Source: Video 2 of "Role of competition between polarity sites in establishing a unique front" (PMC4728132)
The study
The authors film living Saccharomyces cerevisiae cells and use mathematical models to ask how a cell ends up with a single front, the cortical site where the bud will grow.

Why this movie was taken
One idea they test is that a polarity site persists only if it captures a stabilizing factor, and actin cables, which deliver secretory vesicles, are a candidate. Cables are hard to see directly in live cells, so a vesicle protein is used as a surrogate. Diploid cells lacking Rsr1 (so polarity is not tied to inherited landmarks) were arrested with hydroxyurea, released and imaged by spinning disk confocal at 30 °C. The same field is shown twice: left, Bem1-tdTomato, a polarity scaffold protein; right, GFP-tagged Sec4, a Rab GTPase on secretory vesicles. Images are inverted maximum-intensity projections of z-stacks, so darker means more signal. The clock (h:min:s) runs from 00:00:00 to 00:14:15 over 20 frames, which works out to about 45 s per frame. No scale bar is given.

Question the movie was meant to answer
Where and when does each marker accumulate, and how do the two signals compare over time?

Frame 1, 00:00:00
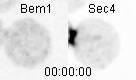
A budding yeast cell normally picks one cortical site for its next bud by concentrating the GTPase Cdc42. Work in this system shows that Bem1 links active Cdc42 to its activator, so a small cluster recruits more of its own components and competing clusters usually lose out. Polarized Cdc42 also directs formins to assemble actin cables, along which myosin V carries secretory vesicles bearing Sec4 to the site for exocytosis. Without Rsr1, inherited landmarks cannot position the cluster. The experiment asks whether vesicle traffic, standing in for cables, locks onto a polarity site early enough to decide which one survives.

At present this cell has no established front. Bem1 is spread through the cytoplasm with only faint, scattered mottling, none of it clearly a polarity cluster, and Sec4 is mostly diffuse too, apart from a weak internal streak that may be Golgi or vesicles in transit. The exception is the intense Sec4 accumulation where the cell abuts its neighbour, cut off by the panel edge. It is probably the mother–daughter neck, where vesicles are delivered for cytokinesis and septum building, with only weak Bem1 at the matching position. If so, secretion is still directed to the old division site and the cell has yet to repolarize.

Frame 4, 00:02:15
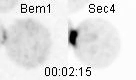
The cell is still finishing its old division, and Bem1 has now joined Sec4 there. Bem1 at the presumed neck was no more than faint patches for the first 45 s, was a distinct narrow band by 01:30 and is still there at 02:15, so this is more than flicker. Sec4 was already intense, so at this site the vesicle marker leads and the scaffold follows. In other work Bem1 also visits the neck around cytokinesis, which supports that reading; its arrival here need not mean a new bud site is forming.

The Sec4 accumulation has meanwhile changed from a flared shape to a straighter bar without becoming appreciably smaller. Vesicles have probably rearranged around the division plane, and no net gain or loss shows, although the core of the signal is saturated and its far side was at first cut off by the panel edge. Elsewhere neither protein forms a lasting cortical cluster, and the faint internal Sec4 patches shift between time points, as Golgi or vesicle groups would.

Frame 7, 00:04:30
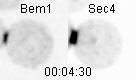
The cell is loading Bem1 onto the division site while vesicle traffic there stays strong. Bem1 at the presumed neck was pale and uneven at 02:15 and 03:00, denser by 03:45, and by 04:30 a compact, intense bar. This steady gain over about two minutes suggests net recruitment from the cytoplasm, although the cytoplasmic pool is not visibly depleted. The frames cannot show what holds Bem1 there. In other work its main neck receptors are Boi1 and Boi2, themselves anchored by the division-site proteins Nba1 and Fir1 (PMC7409549), so Bem1 loading need not mean that Cdc42 is strongly active at the neck.

Sec4 remains a compact bar overlapping the Bem1 position, so cables probably still point to the neck; partial saturation could hide modest changes in vesicle load. Bem1 is therefore catching up with a site that secretion already occupied, the reverse of a scaffold-first bud site. Bem1 builds no lasting cluster elsewhere on the cortex, and Sec4 away from the neck shows only a faint internal patch, probably Golgi or grouped vesicles, so the cell has not yet visibly repolarized.

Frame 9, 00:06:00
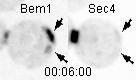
The cell has now broken symmetry, building two new polarity clusters on the cortex roughly opposite the presumed neck. At 05:15 Bem1 was only a faint cortical thickening at the stronger site; by 06:00 it is an intense crescent, with a second, much weaker patch beside it (the authors' arrows mark both). Growth this steep within 45 s fits positive feedback, in which Bem1 with active Cdc42 recruits more of its own complex. Cytoplasmic Bem1 has dimmed by more than a tenth since 04:30, while the diffuse Sec4 signal barely changed, so the clusters are probably drawing on one shared, limited pool and could compete for it.

Bem1 at the neck meanwhile fades over both intervals, perhaps through competition for that pool or local loss of active Cdc42; the frames cannot separate these.

Sec4 stays concentrated at the neck, with at most a barely visible cortical trace near the stronger cluster. Here the scaffold leads, so the initial growth probably does not need concentrated vesicle delivery, although sparse cables would escape this surrogate.

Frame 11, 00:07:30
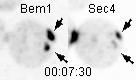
The cell now has two polarity clusters and is starting to send vesicles toward both, unequally. The weaker Bem1 patch condensed into an intense spot by 06:45 and persists at 07:30. The stronger crescent was largest at 06:45, then lost nearly a third of its area as it compacted. Cytoplasmic Bem1 fits this: it reached its lowest level at 06:45, roughly a quarter below its 04:30 level, and partly recovered by 07:30 as the stronger cluster shrank and Bem1 nearly vanished from the neck. The clusters thus seem to have drained the pool and then begun to give Bem1 back, with the stronger one losing first. Competition has not yet eliminated the weaker.

Sec4 forms a small spot at the stronger cluster at 06:45, about 45 s after Bem1 was intense there, and is distinct by 07:30. At the weaker cluster a faint patch also appears at 06:45, then streaks lying partly between the two sites. This order fits Cdc42 recruiting formins that then build cables, so vesicle capture probably follows cluster growth, though it could still influence which cluster survives.

Sec4 stays intense at the neck, though slightly reduced, after Bem1 has largely gone, so its retention there does not need concentrated Bem1.

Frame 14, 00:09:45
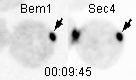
The cell has resolved the competition and now has a single front. At 08:15 both Bem1 clusters were still intense though already shrinking, and Sec4 had gathered into a distinct spot at the weaker one too. By 09:00 that cluster kept only a trace of Bem1 and diffuse Sec4 streaks, and by 09:45 both were gone. The loser thus collapsed mostly within one 45 s interval, just after attracting vesicles, so capturing vesicles, and presumably cables, did not guarantee its survival.

The winner did not grow at the loser's expense during the collapse: it shrank too, and cytoplasmic Bem1 rose by 09:00. It regained a little by 09:45 as the cytoplasm dimmed again. Released Bem1 therefore probably passed through the shared pool, and falling Bem1 at both sites suggests that negative feedback trimmed the clusters while they competed.

Sec4 at the winner has climbed steadily since 06:45, without a clear jump at the collapse. A larger share of cables could have helped the winner, but vesicles could equally have followed the surviving Cdc42; 45 s sampling cannot order these.

Sec4 at the neck is somewhat smaller and less uniform but still strong, so secretion there continues alongside the new front.

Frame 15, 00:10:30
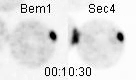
The cell is now holding its single front steady. Over these 45 s the winning Bem1 patch keeps its place and compact form, and Sec4 remains concentrated over the same cortex. No second Bem1 cluster returns, so the loser's collapse was not a brief fluctuation. In other work Bem1 and Cdc42 exchange between patch and cytoplasm within seconds, so this stable patch is probably maintained by continual re-recruitment, with vesicles still arriving as others fuse. Both signals are saturated, so a slow gain or loss would be hidden. Faint Sec4 haze just inside the front could be incoming vesicles, but it is too weak to be sure.

Sec4 at the presumed neck changes from a lobed mass to an uneven bar along the division plane, without Bem1 reappearing there. Vesicles are probably being redistributed as septum building continues. The old site therefore has not yet given up its vesicles, even with a front established elsewhere.

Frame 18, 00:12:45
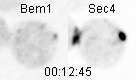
The cell is dispersing Bem1 from its only front while keeping vesicles there. Bem1 is still intense at 11:15, shrinks to a small spot by 12:00 and is just a faint trace at 12:45, about a tenth of its 11:15 signal. Cytoplasmic Bem1 rises as the patch fades and Sec4 stays sharp at the same cortex, which argues against bleaching or focus drift. Bem1 is therefore leaving faster than it is recruited, and apparently returns to the pool. In other work, phosphorylation of Cdc24, the Cdc42 activator, lowers its activity and gives negative feedback (PMC5386590); delayed feedback of this kind can make clusters oscillate, and it could be acting here.

Sec4 at the front eases only slightly, with haze just inside it at 12:00 and faint streaks at 12:45, suggesting that vesicles are still arriving along cables. Concentrated vesicles thus do not suffice to retain Bem1, and Sec4 persistence need not report an intact scaffold. A faint Bem1 spot elsewhere on the cortex at 12:45 is too brief to call a new cluster.

Sec4 at the neck falls at 12:00 to less than half its starting amount, then begins to regain by 12:45, without Bem1, so vesicles are being delivered or regrouped at the old site again.

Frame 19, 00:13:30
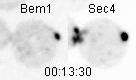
The cell has rebuilt its Bem1 cluster at the same front, so the loss by 12:45 was a deep dip rather than the end of the site. Within 45 s the faint trace becomes an intense, compact patch beneath the persistent Sec4, and cytoplasmic Bem1 falls as it forms. Such a quick return fits residual Cdc42 and Bem1 reseeding positive feedback, and a dip followed by recovery strengthens the case for delayed negative feedback, though one cycle cannot prove oscillation. Similar dips occur in other cells of this study; in one filmed with Cdc42, Cdc42 and Bem1 faded and returned together at the winning site. The faint Bem1 spot elsewhere has gone, so no rival used the gap.

Sec4 stayed concentrated throughout, so vesicles or their cables could have kept the site marked, but the surviving Bem1 trace could have sufficed. The front shifts slightly outward, but much of this is movement of the whole cell, so it is not evidence of a bud.

At the presumed neck, Sec4 lies in separate clumps with a faint extension into this cell, still without clear Bem1. Its total has risen since 12:45, so vesicles are gathering again around the old site rather than dispersing.

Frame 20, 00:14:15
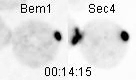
The cell is still strengthening its recovered front. Bem1 spreads from a compact patch into a larger one with a saturated core at the same cortex, nearly doubling its area to about its size before the dip, while cytoplasmic Bem1 falls further. Recruitment therefore still outpaces loss 45 s after the rebound, as expected if positive feedback again draws Bem1 from the cytoplasm; a single dip and recovery still cannot prove oscillation. Sec4 at the front is slightly larger, and no rival cluster appears. The patches barely move relative to the cell, and no bud outline is visible.

At the presumed neck, Sec4 gathers from separate clumps into one dense, branched mass, still without clear Bem1. The amount there is back near its starting level after having more than halved by 12:00, so vesicles have returned to the old site, not merely rearranged. Which side of the neck they occupy cannot be told.

Overall, Bem1 led Sec4 at both new clusters, the loser collapsed despite attracting vesicles, and Sec4 outlasted Bem1 during the dip. In this one cell, vesicle capture looks more like a follower of polarity than a guarantee of survival, although sparse cables could escape this surrogate.

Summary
Budding yeast choose a bud site when Bem1 and active Cdc42 recruit more of their own complex; polarized Cdc42 then orients the actin cables that carry Sec4 vesicles. At 00:00 this cell was still directing vesicles to its presumed division site, where Bem1 formed a band by 01:30 and peaked near 04:30. As Bem1 faded there, the cell built two new cortical clusters by 06:00 on the opposite side, and cytoplasmic Bem1 dimmed, roughly a quarter below its 04:30 level by 06:45. Sec4 became detectable at both clusters by 06:45 and distinct at the stronger by 07:30 and the weaker by 08:15. The weaker cluster collapsed by 09:00 and was gone at 09:45. The winner shrank as well while cytoplasmic Bem1 recovered, so competition for a shared pool probably acted together with negative feedback. Bem1 at the remaining front then fell to a trace by 12:45 and recovered at 13:30, probably through delayed negative feedback, while Sec4 stayed concentrated. By 14:15 both proteins marked a single strong front, but no bud outline was visible. Sec4 at the old site more than halved by 12:00, then returned to about its starting amount.

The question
The movie answers the question partly. Bem1 and Sec4 accumulate at the same places but on different schedules. At the presumed neck, Sec4 comes first (00:00), Bem1 joins (01:30–04:30) and leaves by about 07:30, and Sec4 remains, dipping and then recovering. At both new clusters Bem1 leads by about 45–90 s, depending on how faint a signal is counted; the sampling shows no reliable difference between winner and loser in this lag. The loser collapses despite having gathered Sec4 (08:15–09:45), and Sec4 outlasts Bem1 during the dip (12:00–12:45). Vesicle capture therefore did not guarantee survival. Whether cables helped the winner stays open, given saturation, 45 s sampling, a single cell and an indirect cable marker.

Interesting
1. Bem1 nearly vanished from the established front, returning to the cytoplasm, then rebuilt at the same place (11:15–13:30). Similar dips occur in other cells of this study, and in one Cdc42 faded and returned with Bem1, so the whole complex may cycle. Residual Cdc42 or the vesicles may preserve site memory. The dip is clear; its cause is uncertain. Image active Cdc42 with Bem1 every few seconds, with non-phosphorylatable Cdc24 or after latrunculin.

2. Cytoplasmic Bem1 fell as the clusters grew and rose as they shrank (05:15–09:00), while Bem1 left the presumed neck (05:15–07:30). The pool change supports a shared, limited supply. Whether the neck lost Bem1 to that competition or was shut off locally is speculative. Photoconvert neck Bem1 and follow it; inhibiting Cdc42 would be harder to read, because it could affect the neck itself.

3. Sec4 at the presumed neck more than halved and then recovered without Bem1 (07:30–14:15), so other factors, perhaps the exocyst or a neck formin, may bring vesicles there. The regain is clear, but the neighbour's contribution is unknown because the view is cropped. Image both cells with exocyst and septum markers, and inactivate Bni1, the formin reported to replace Bnr1 at the division site before cytokinesis (PMC4714816).

